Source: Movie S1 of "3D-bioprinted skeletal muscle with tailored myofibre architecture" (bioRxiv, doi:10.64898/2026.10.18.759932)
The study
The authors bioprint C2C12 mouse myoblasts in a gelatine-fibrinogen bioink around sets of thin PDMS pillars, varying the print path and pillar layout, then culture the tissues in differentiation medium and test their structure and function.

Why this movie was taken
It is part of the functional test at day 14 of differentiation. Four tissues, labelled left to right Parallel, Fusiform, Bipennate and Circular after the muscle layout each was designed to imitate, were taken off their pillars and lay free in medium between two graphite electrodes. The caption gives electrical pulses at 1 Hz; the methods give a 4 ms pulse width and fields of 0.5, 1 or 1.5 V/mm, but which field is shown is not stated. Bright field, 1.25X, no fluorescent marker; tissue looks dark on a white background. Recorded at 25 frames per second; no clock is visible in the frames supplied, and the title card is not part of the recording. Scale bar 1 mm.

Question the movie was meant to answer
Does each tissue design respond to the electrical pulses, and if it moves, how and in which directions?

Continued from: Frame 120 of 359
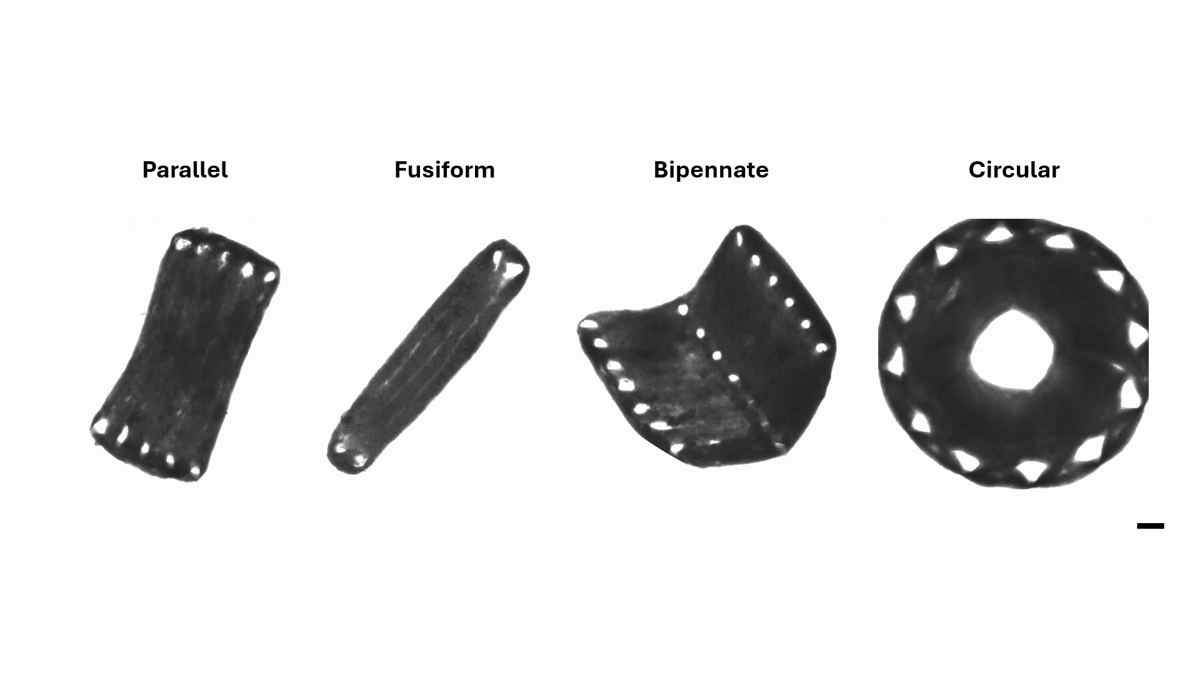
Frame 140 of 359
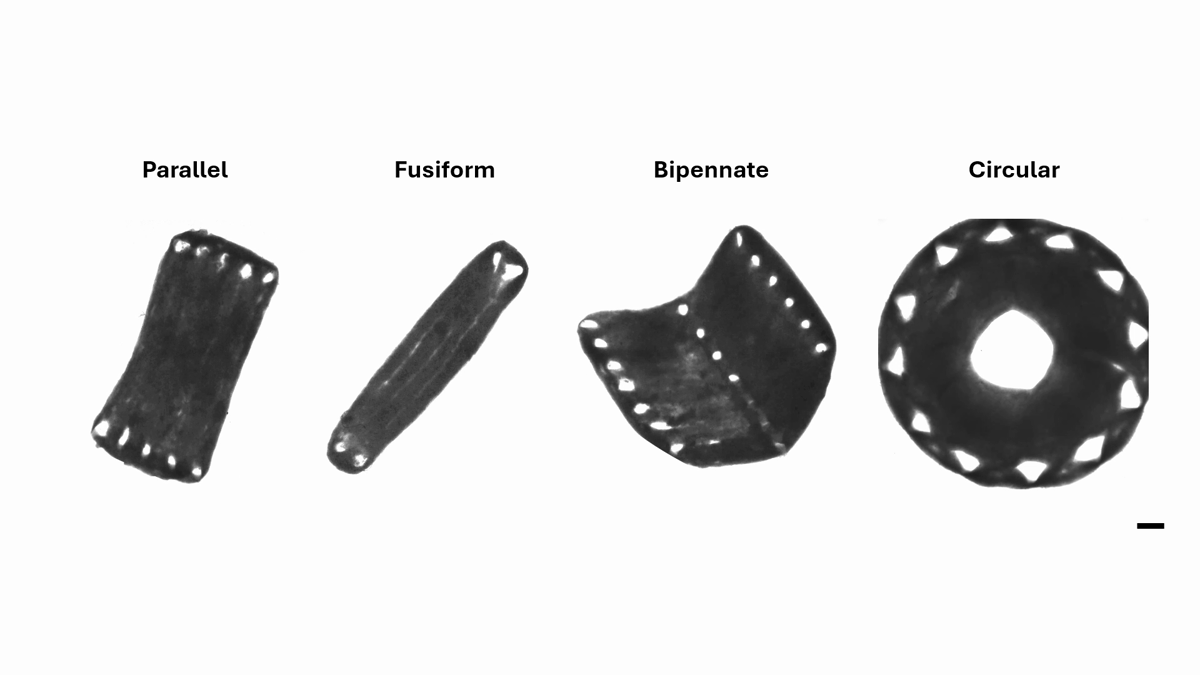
All four tissues go through a third twitch. Circular and Bipennate begin a frame or two before Parallel and Fusiform. Within about 0.2 s Fusiform shortens by about 2.4%, Parallel by about 1.6% and Bipennate's tips close by about 0.9%, while Circular's opening loses about 4% of its area. All then relax. By the end Bipennate and Circular have recovered most of the way, whereas Fusiform is only a little over half recovered.

The directions are those of the first two twitches. Parallel and Fusiform shorten along their streaks, both wings of Bipennate draw in on a still seam, and Circular tightens around its opening. Both ends of Fusiform are drawn in, the upper nearly twice as far as the lower, so both carry load. Probably another synchronised release of calcium drove them, then cross-bridges let go and the matrix recoiled.

This twitch starts about 30 frames after the last. Only about 24 of each 30 images are distinct, the rest being repeats, so at 25 recorded frames per second the interval is close to one second. That fits 1 Hz pacing, without a pulse marker to prove it. Parallel turns by a further 0.6°, so its pull or its contact with the dish is probably uneven.

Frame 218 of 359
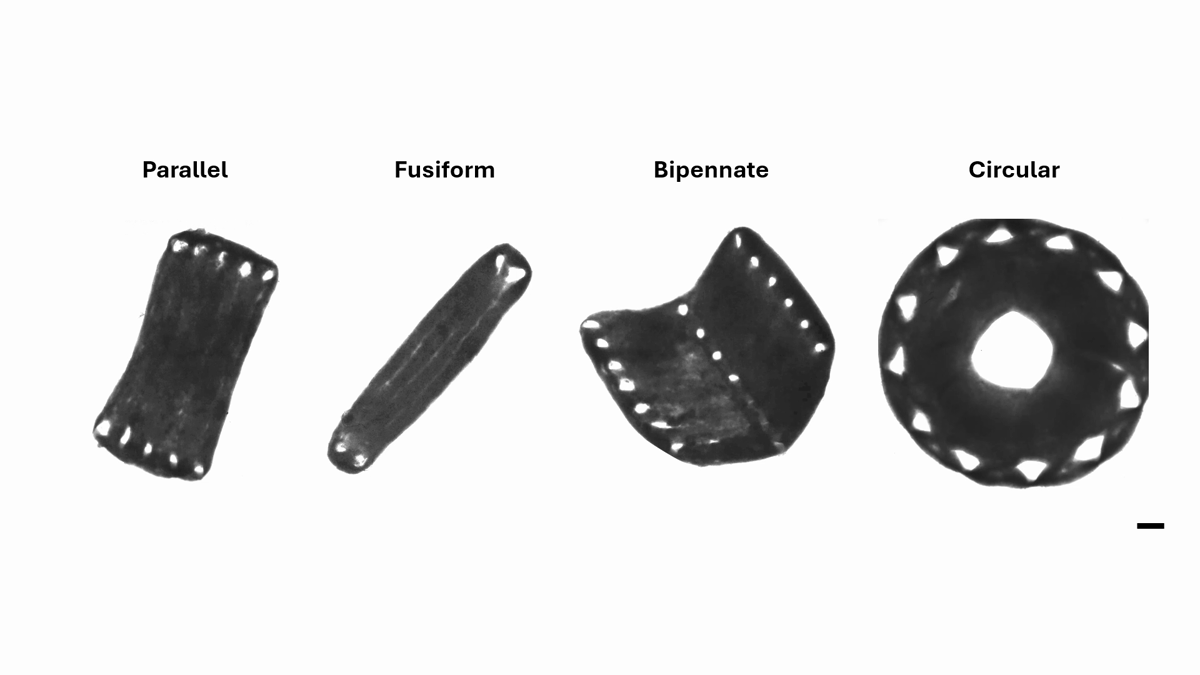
All four tissues keep responding to every cycle. After the third twitch fades, two more full twitches follow and a sixth is rising, about 30 frames apart, which is close to one second. Each time Fusiform shortens by about 2.4 to 2.5%, Parallel by about 1.6% and Bipennate's tips close by about 1%, while Circular's opening loses about 4% of its area. At the end Circular is almost at its sixth peak while Fusiform is still being pulled in.

Steady twitch size argues against fatigue, so calcium release and reuptake by SERCA probably recover between pulses. Relengthening is less complete. Between twitches Fusiform now rests about 0.9% shorter than at the start, Bipennate's tips about 0.7% closer and Parallel about 0.4% shorter, and Circular's opening is about 1% smaller. This small set builds up step by step. It could come from friction holding a loose tissue where it was pulled, from a matrix that recoils too slowly, or from tension that never fully falls.

Parallel also turns by about 0.8° and Fusiform's upper end swings about 0.7° the other way, mostly during twitches, as if unequal pull were ratcheting them round.

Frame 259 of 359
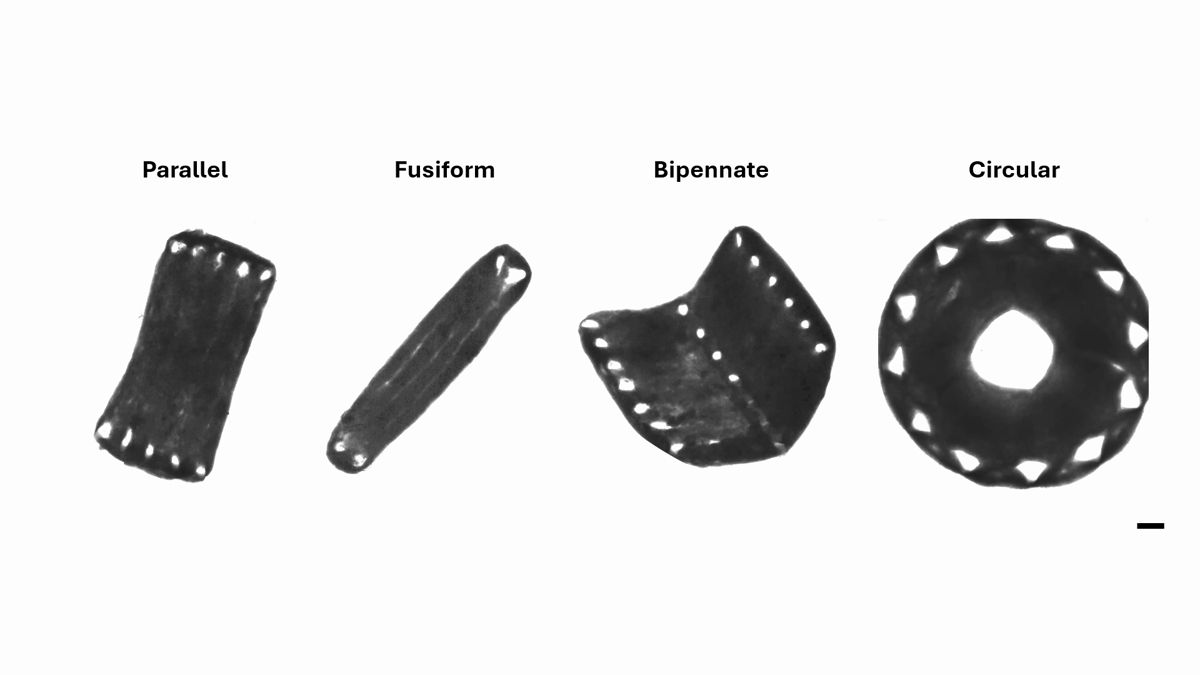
All four tissues finish the sixth twitch, rest, and go through a seventh, again about 30 frames after the last. Fusiform shortens by about 2.5%, Parallel by about 1.6%, and Circular's opening loses about 4% of its area. Bipennate's tips close by about 0.85%, around a fifth less than in the twitch before. By the end Bipennate and Circular are nearly back at their resting shapes while Fusiform and Parallel are still relengthening.

The steady size in three designs suggests that SERCA refills the calcium store between pulses. Bipennate's weaker pull may mean that fewer myotubes reached threshold, but with a peak only a few frames long it could partly be missed between images.

Recovery stays slightly incomplete. Before this twitch Fusiform rests about 1% shorter than at the start, and Bipennate's tips sit about 0.8% closer. Parallel is about half a percent shorter, and Circular's opening about 1.5% smaller. Parallel turns by about another 1°, but its rows of holes also come closer in each twitch, so it both contracts lengthwise and pivots.

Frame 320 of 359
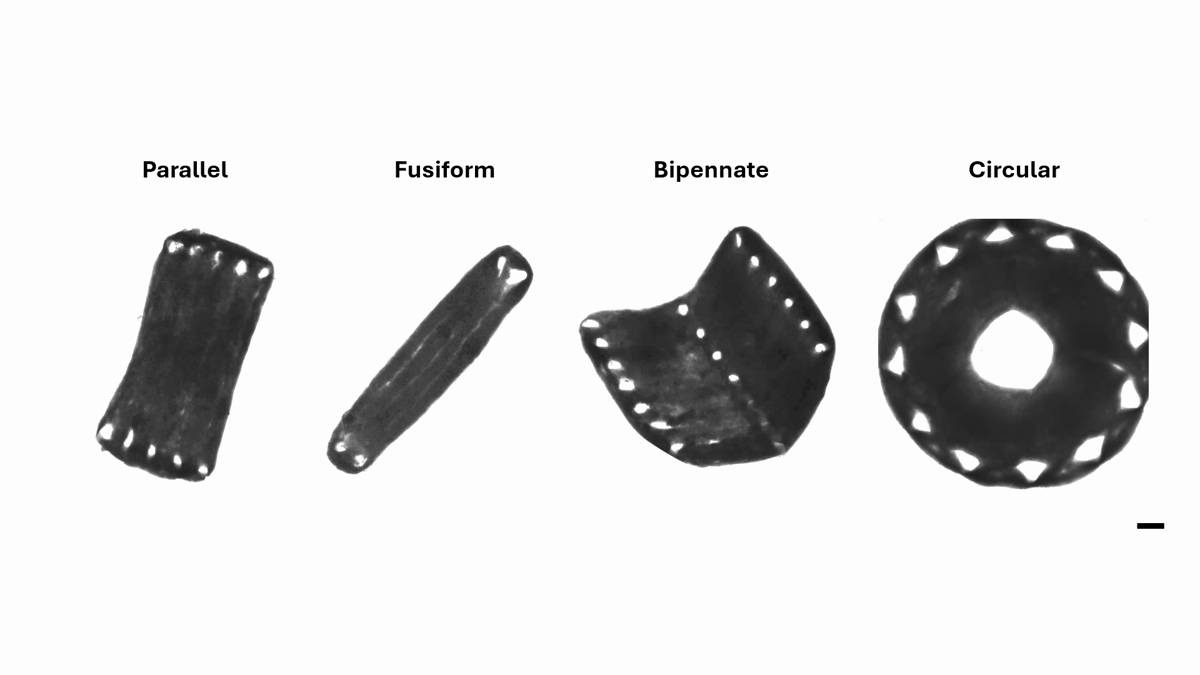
All four tissues complete two more twitches, the eighth and ninth, and are recovering from the ninth at the end. Both keep the spacing of about 30 frames, close to one second. Fusiform shortens by about 2.4% each time and Parallel by about 1.7%, and Circular's opening loses about 4% of its area. Bipennate's tips close by about 0.9% and then 1.1%, so its weaker spell is passing rather than a run-down.

Excitation and calcium cycling therefore probably recover between pulses. In flat C2C12 cultures, too, 1 Hz pulsing gave comparable contraction for three hours (PMC3534077). What does change is the resting shape. Before the ninth twitch Fusiform rests nearly 1.2% below its starting length and Bipennate's tips sit about 1.1% closer than at first, each still slipping by about a tenth of a percent per cycle. Friction with the dish or slow recoil of the matrix could do this without any change in the muscle.

Parallel turns by a further 1.3°. Its upper row moves most, while its lower row mainly shifts sideways, so the lengthwise twitch and the pivot occur together.

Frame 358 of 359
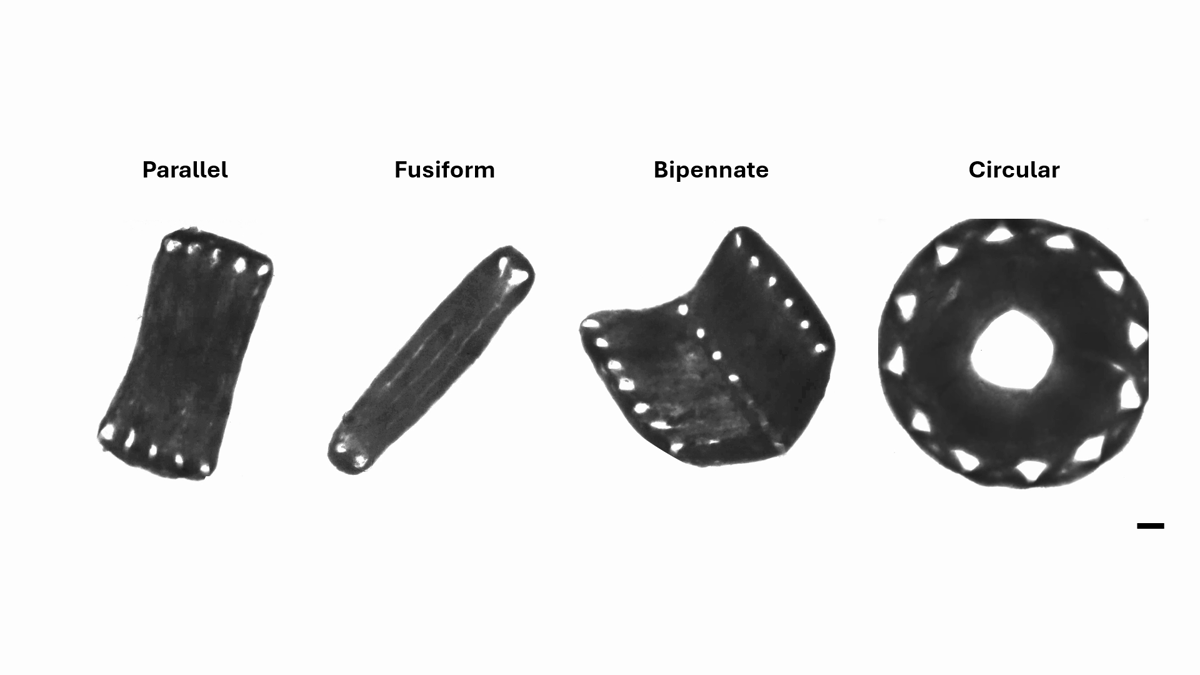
All four tissues finish recovering from the ninth twitch and complete a tenth, still on the spacing of about 30 frames. Fusiform shortens by about 2.4% and Parallel by about 1.7%. Bipennate's tips close by about 1.1%, while Circular's opening loses about 4% of its area. These are as large as the early twitches or slightly larger, so there is no sign of fatigue over ten cycles.

Relaxation is rapid but not total. Circular and Bipennate are nearly level by the end, while Fusiform and Parallel are still lengthening slowly. Relative to the start, Fusiform is now about 1.4% shorter and Bipennate's tips 1.4% closer. Parallel is about 0.9% shorter and Circular's opening about 2% smaller in area. Parallel has turned about 6° in all and Fusiform about 2.5° the other way. Friction and viscoelastic matrix are the simplest explanations for this slow set, though residual tension is possible.

The movie therefore shows a repeatable twitch in every design. Parallel and Fusiform shorten lengthwise, both wings of Bipennate draw in on a fixed seam, and Circular tightens around its opening. Movement is largest in Fusiform, but that is free shortening, which also depends on thickness, friction and field direction, so it does not rank force.

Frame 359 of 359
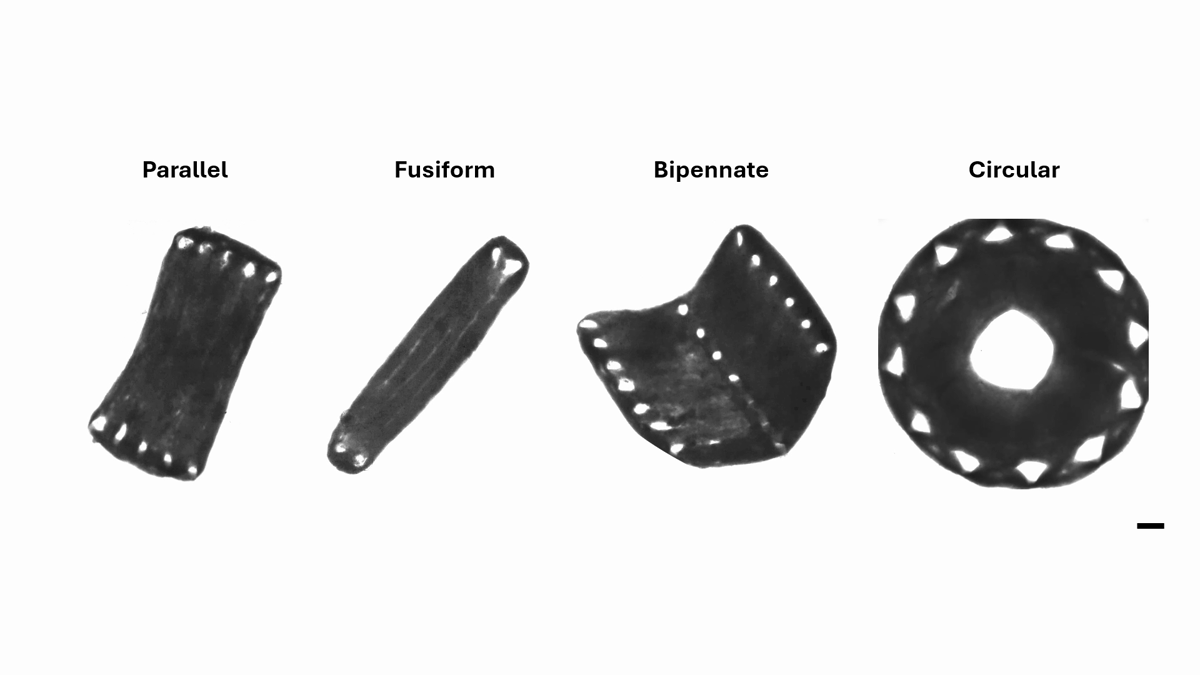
All four tissues jump back to their starting positions here without a new twitch. In one frame step Parallel turns back about 6° and Fusiform's upper end swings back about 2.5°. Fusiform becomes about 1.4% longer, Parallel about 0.9% longer and Bipennate's tips 1.4% further apart, while Circular's opening gains about 2% in area. Every measured length, angle and area returns to that of the first recorded frame, so this is a cut back to the start of the recordings, not muscle relaxing.

The jump is useful because it shows at a glance what ten twitches left behind. Each tissue had stayed slightly contracted and two had pivoted. Unequal pull across a loose tissue, with friction or slow matrix recoil preventing full return, could ratchet it in this way, though medium flow could turn a tissue too. The even tightening of Circular is harder to explain by flow. The step adds no evidence of contraction itself.

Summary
The four tissues work as cell-matrix composites. Probably each pulse depolarises fused C2C12 myotubes, the sarcoplasmic reticulum releases calcium, and cross-bridges pull against fibrin and gelatine until SERCA clears the calcium and the matrix recoils. None of these molecules is seen here, though in flat C2C12 cultures calcium and contraction both follow 1 Hz pulses (PMC3534077).

The title card fills the first 58 frames. All four tissues then rest briefly and give ten separate twitches, beginning at frames 69 to 70, 94 to 97 and then about every 30 frames. About one image in five is a repeat, so 30 frames are close to one second. The first interval is shorter in every tissue, and Circular's first recovery jumps, so images are probably missing there. Shortening takes 0.1 to 0.2 s and relaxation a few tenths of a second, with no fusion. Frame 359 cuts back to the start.

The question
Every design responds, each in the direction of its layout. Fusiform shortens lengthwise by about 2.4 to 2.5%, its upper end moving about twice as far as the lower. Parallel shortens lengthwise by about 1.4 to 1.7% while pivoting. Bipennate's outer tips close by about 0.8 to 1.1% from both sides onto a still seam. Circular's opening loses about 4% of its area, equally in width and height, and its ring of holes moves inward all round. Steady size over ten twitches shows no fatigue. Regular one-second recurrence supports pacing, but there is no pulse marker or unstimulated control. Free shortening does not rank force.

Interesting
1. Relaxation differs between designs. From half-shortened to half-recovered takes about 0.25 s in Circular's opening, about 0.3 s in Fusiform and 0.35 s in Parallel. Ring tension, a stiffer matrix, drag on free ends or different calcium clearance could explain it. The difference is fairly sure, its cause unknown. Calcium imaging alongside edge tracking, with stiffness measurements, would separate these.

2. No tissue returns fully. Before the tenth twitch Fusiform rests about 1.2% short and Bipennate's tips about 1.3% closer, with Parallel about 0.7% short and Circular's opening about 1.7% smaller in area. Parallel turns about 6° and Fusiform about 2.5° the other way. Friction, slow matrix recoil or residual tension could ratchet them. The set is sure, the mechanism a guess. Unpulsed controls, a myosin inhibitor after the last pulse and a low-friction surface would test it.

3. Fusiform's and Bipennate's twitches become briefer at similar or greater depth. Fusiform's half-width falls from about 10 to 8 frames between the second and last, and Bipennate's from nearly 10 to about 6, while Circular's and Parallel's change little. Faster calcium clearance, or less friction once the tissue has settled, could explain this. The trend is moderately sure, since few images span each twitch. Faster filming with calcium imaging would decide.

